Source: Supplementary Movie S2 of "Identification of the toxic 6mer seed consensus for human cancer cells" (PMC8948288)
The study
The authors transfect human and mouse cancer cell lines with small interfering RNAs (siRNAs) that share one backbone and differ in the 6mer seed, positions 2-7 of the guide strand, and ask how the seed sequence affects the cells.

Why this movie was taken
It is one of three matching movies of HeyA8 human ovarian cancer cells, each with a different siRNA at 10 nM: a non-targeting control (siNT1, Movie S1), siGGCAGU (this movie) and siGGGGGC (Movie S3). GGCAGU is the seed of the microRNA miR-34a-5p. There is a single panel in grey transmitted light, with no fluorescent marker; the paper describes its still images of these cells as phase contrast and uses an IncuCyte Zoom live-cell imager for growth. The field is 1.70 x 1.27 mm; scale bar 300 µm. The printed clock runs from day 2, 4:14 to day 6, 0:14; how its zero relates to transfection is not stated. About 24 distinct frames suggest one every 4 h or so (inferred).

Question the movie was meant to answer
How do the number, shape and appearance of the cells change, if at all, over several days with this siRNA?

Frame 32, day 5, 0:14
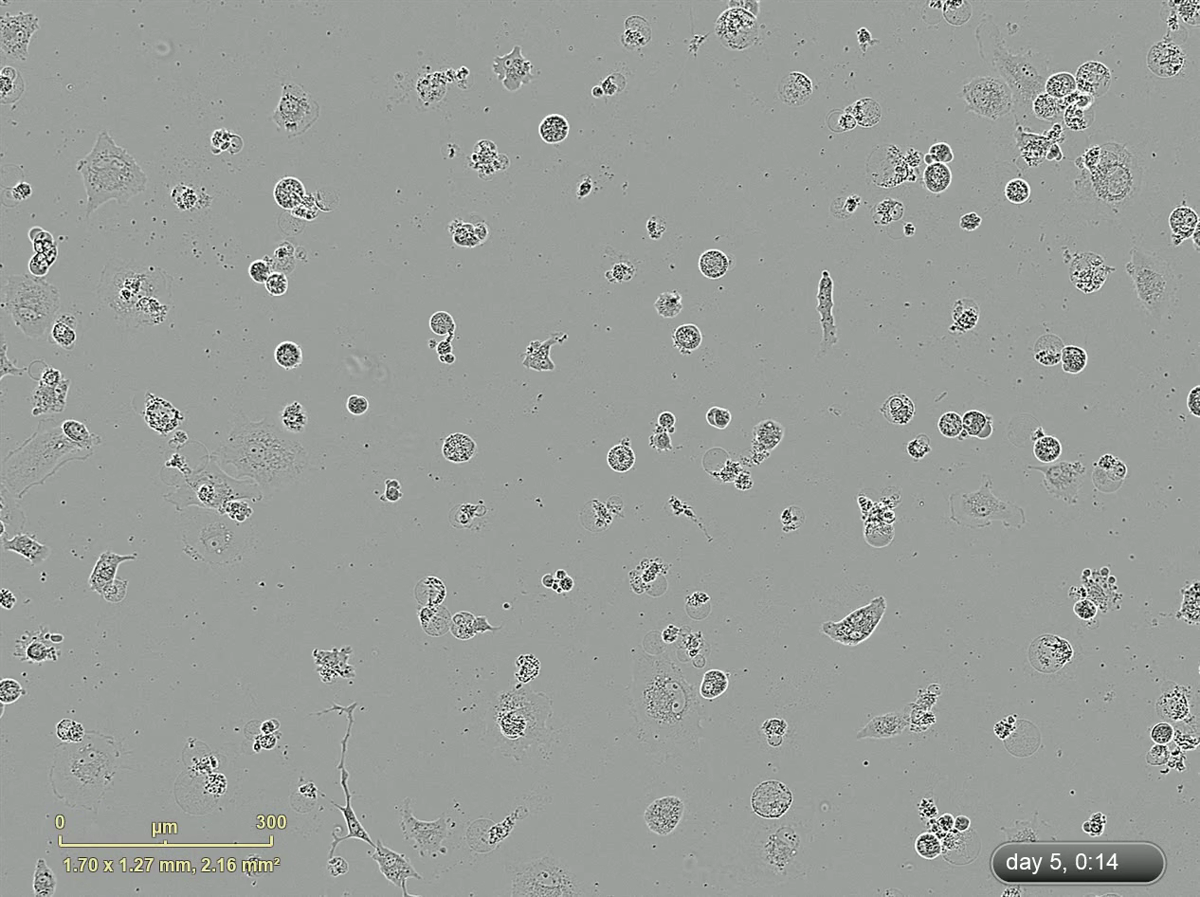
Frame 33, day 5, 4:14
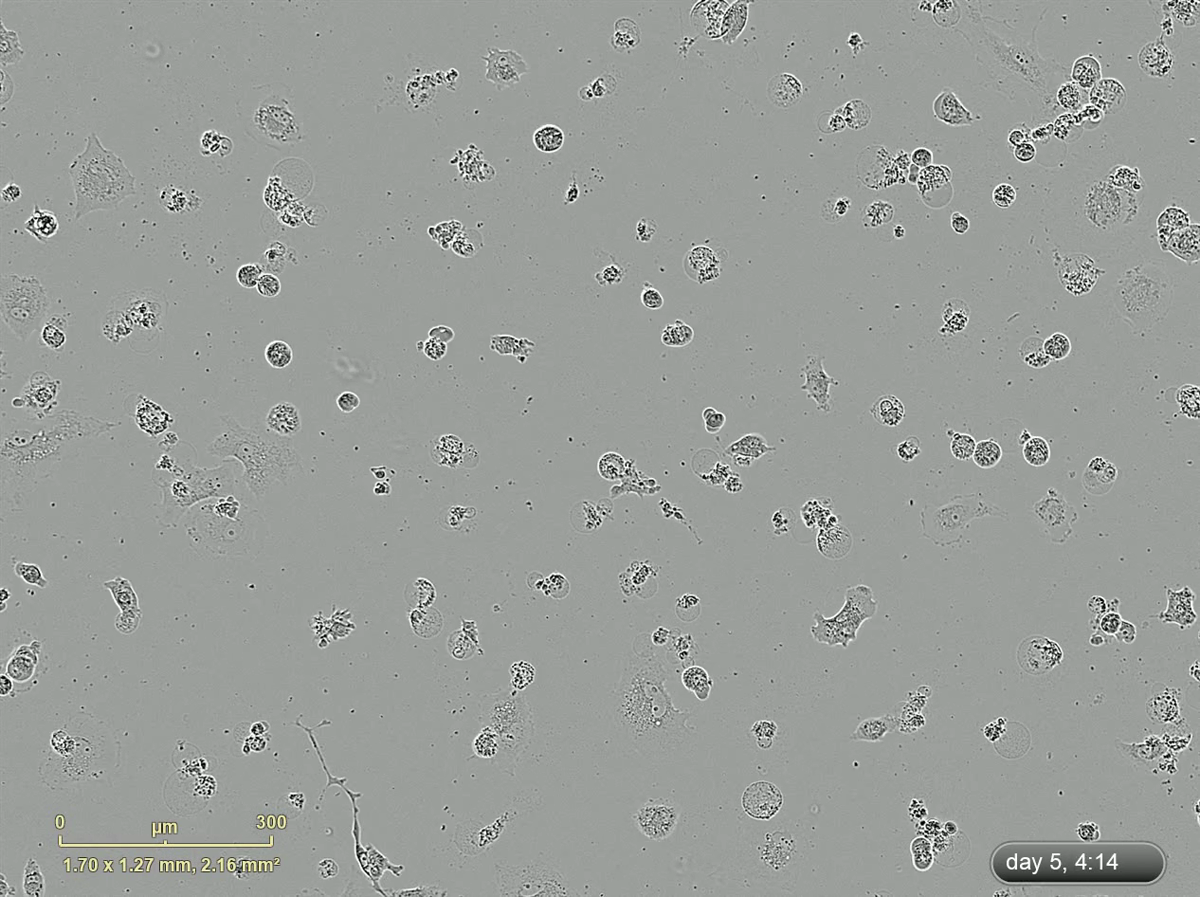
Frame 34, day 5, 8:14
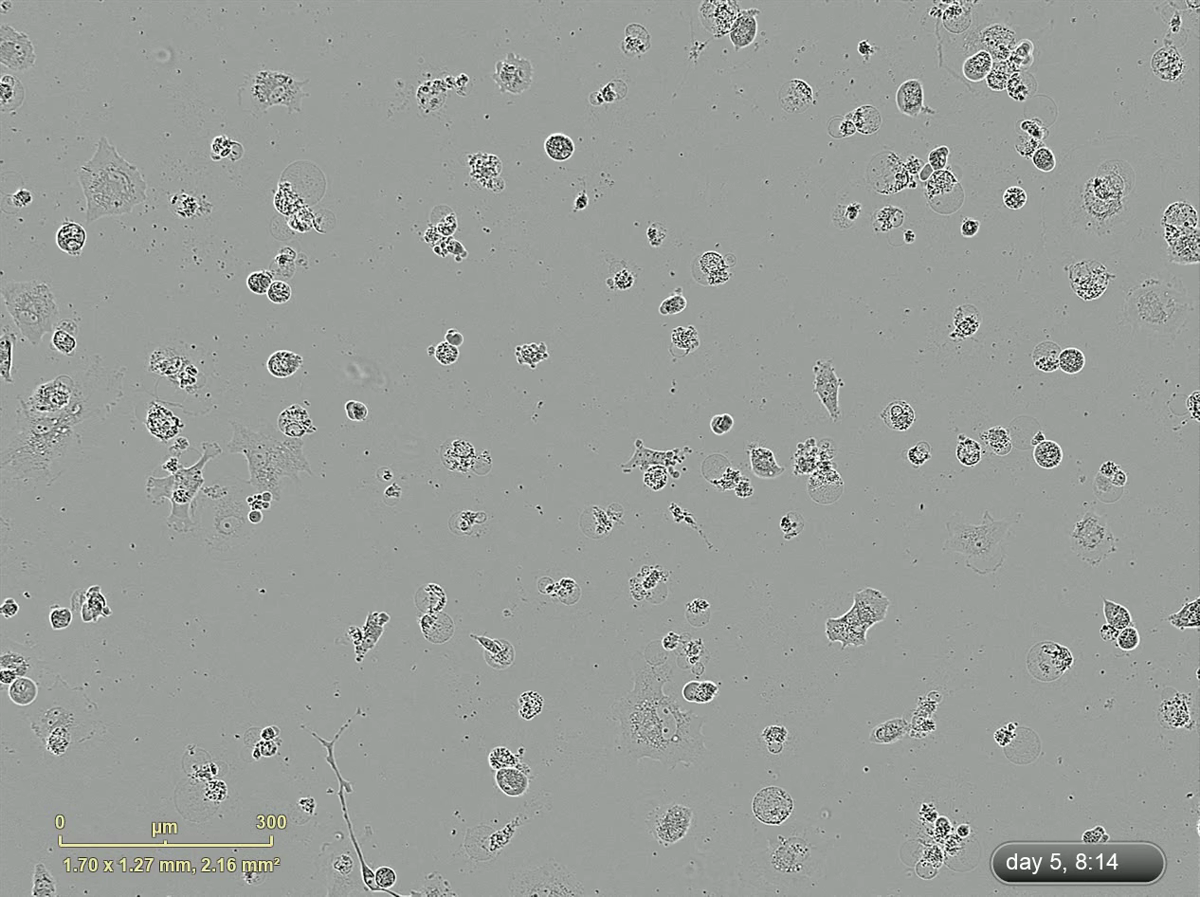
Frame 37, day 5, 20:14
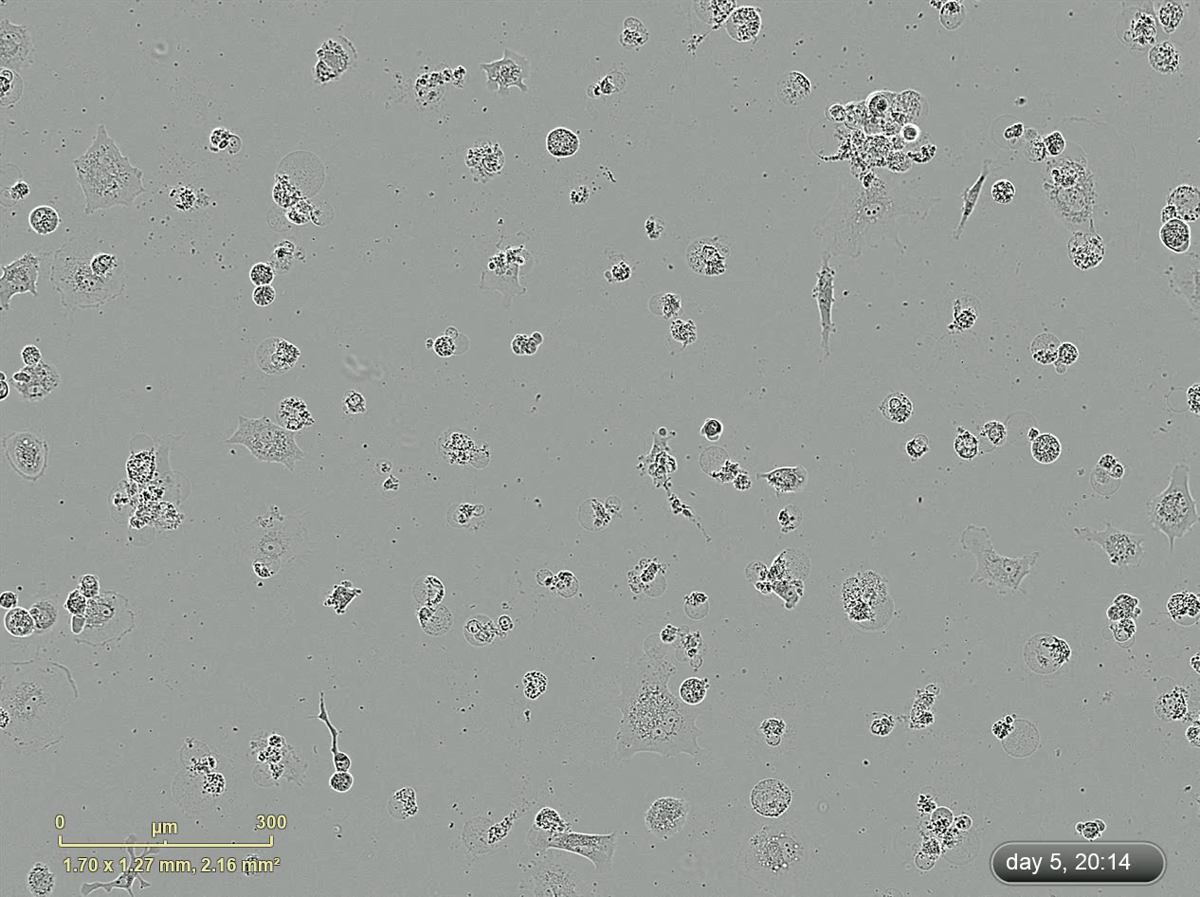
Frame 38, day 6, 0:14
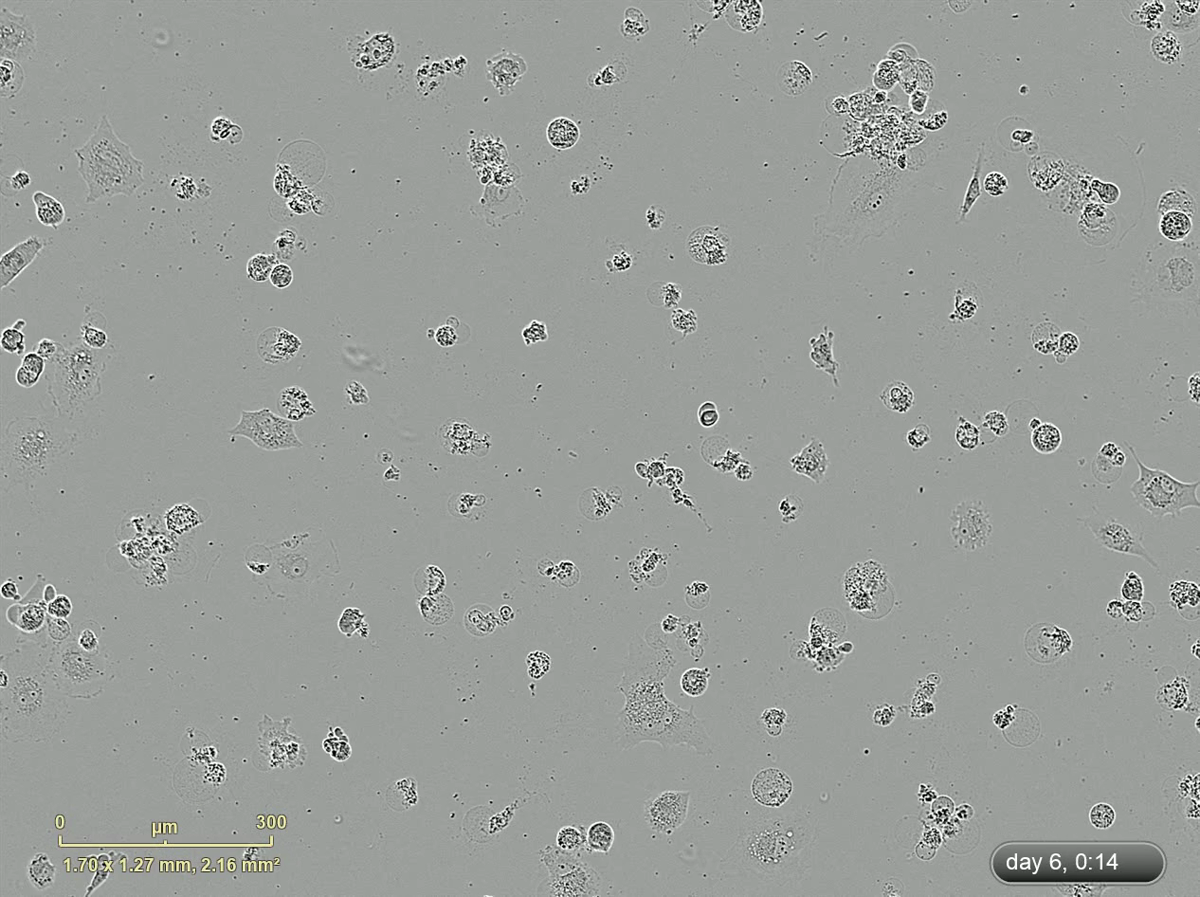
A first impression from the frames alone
Remnants that lay still for a day or more are gathered into heaps at two sites within hours. Seen: ragged bodies at upper right hold their arrangement from about day 4 into day 5, then pack into one heap by day 5, 16:14 with a thin, very spread cell beneath. A separate clump grows at left over the same period. Inference: live cells are probably hauling dead material by adhesion and contraction. The late start at both sites could mean survivors acquire clearance behaviour, or that remnants only become sticky after secondary necrosis, for example through released DNA. Epithelial and tumour cells are known to engulf dead neighbours, but this siRNA setting would be a new context.

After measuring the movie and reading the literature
Surviving cancer cells sweep dead neighbours into heaps
In cultures of ovarian cancer cells dying from a toxic RNA, old dead remnants mostly lie still, and when one does shift or join a heap a crawling survivor is nearly always touching it or right beside it (25 of 27 shifts seen).

What cannot be tested here comes first: there is no live or death marker, no perturbation and only one frame per 4 h. The movies show who is beside a remnant when it moves, not the force.

The first reader's observation holds. In Movie S2, remnants at upper right keep their place to within a pixel for about 24 h, then join one object in a single 4 h step; a second heap forms at left. Three details change. About half of the upper-right heap was already mobile, as a cluster of round bodies on a very spread cell. The total area falls little, so this is joining more than packing. And the left heap travels 62 and 81 µm in two steps, while the upper-right one hardly moves.

Movie S3, with a different toxic siRNA, is the strongest case, because most of its field is dead and still. One spread cell crosses the lower centre and six remnants leave their places in the order it reaches them, five of them after at least 24 h at rest. At upper left, resting groups join as elongated cells arrive. A live-looking cell is present at all four heap sites.

I inspected every automatic displacement. Only 27 of 57 were real; in 25 of these a live-looking cell touched or lay beside the remnant, against about 3-4 of 48 still events from the same frames (one reader, not blind). An independent texture measure agrees, with odds ratios of 25 and 11, or about 5.6 in each movie if only the frame before the move is used. Against a simple trigger, most remnants with live texture nearby did not move: 53 of 64 intervals in S2, 174 of 183 in S3. Two moves had no spread cell in contact. Nearness to a survivor is thus nearly always seen with movement but is far from sufficient.

The proposed late switch is not supported: about half of the real moves finish by frame 34, S2 rates are equal early and late (P=1.0), and the rise in S3 is not significant on few events (P=0.12). Late heaps may simply reflect more resting remnants. Flow is unlikely, as neighbours hold their place.

The paper and its figure of this experiment do not mention this. The nearest opened work shows embryonic epithelial cells pushing and engulfing corpses, and senescent tumour cells engulf others. What remains is modest: serial gathering of old corpses by survivors of toxic siRNA, clearest in one cell.

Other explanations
Fluid flow, plate handling: under 2%. For: a few specks near heaps gave shifts of 9-14 px (1 of 6, 0 of 4, 2 of 7, 1 of 5; possible mismatches). Against: neighbouring remnants keep place within a pixel in the same intervals.
Corpse stickiness acquired with time (secondary necrosis, DNA) as the trigger: about 8%. For: could explain why most nearness has no effect, and is untested as a permissive factor. Against: adjacent remnants lie unjoined 24 h or more, and movement follows arrival order.
Survivors acquire a clearance state late: about 10%. For: S3 late rate is nominally three times higher (P=0.12), and multi-remnant heaps in S2 are only late. Against: single moves occur throughout; S2 rates are equal; early S2 had few resting remnants to test.
Heap A's carried part is dying live cells or progeny clustering by themselves: about 20% for that part. For: bodies smooth, bright, round, mobile. Does not explain S3.
Survivors merely push past debris rather than clearing it: cannot be separated from active clearance; likely a share. For: a dropped body, and no loss of material shown.
Engulfment versus surface carriage: cannot tell; heaps exceed a cell body, so most material is probably outside (inference).

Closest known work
Nearest opened: PMC13522565 (Nat Commun 2026, zebrafish embryo). Epithelial cells engulf apoptotic cells and push them with 'epithelial arms', making passive targets move. Same: non-professional live cells mechanically displace corpses. Differs: embryo, effect is dispersal, E-cadherin/catenin mechanism. It credits an earlier paper of that group, not opened. Left as new: serial collecting of old remnants into a heap by one tumour cell surviving toxic siRNA.
PMC9632905 (passages opened): senescent tumour cells after chemotherapy extend lamellae, overtop and engulf other cells, live imaging. Differs: engulfment of prey, no heap found in the passages read.
PMC7864402 (passages opened): normal tissue cells attach to and engulf heat-killed kin. Differs: added corpses, confluent layers, stained fixed cells.
PMC5655136 (opened by keyword; earlier DISE paper): no match for debris, engulf or clump.
PMC5712531, PMC11390485 (abstracts only): non-professional efferocytosis is long known.

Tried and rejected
Raw shifts without registration: jitter dominates. Registration of S1 fails once confluent; S1 judged by eye only, and a cluster at a vacuolated giant cell in S1 frames 13-17 is ambiguous and not counted. Compaction of heap A: total area falls only 13%. Automatic 'moved' calls: 30 of 57 false on inspection, so the first odds ratios were replaced. Late onset: no support in S2, underpowered in S3. Speck tracking: too few matches (4-7 per test) and 4 outliers of 22. My first draft said arrival of a survivor is enough as a trigger; withdrawn, because most live-texture intervals show no move.

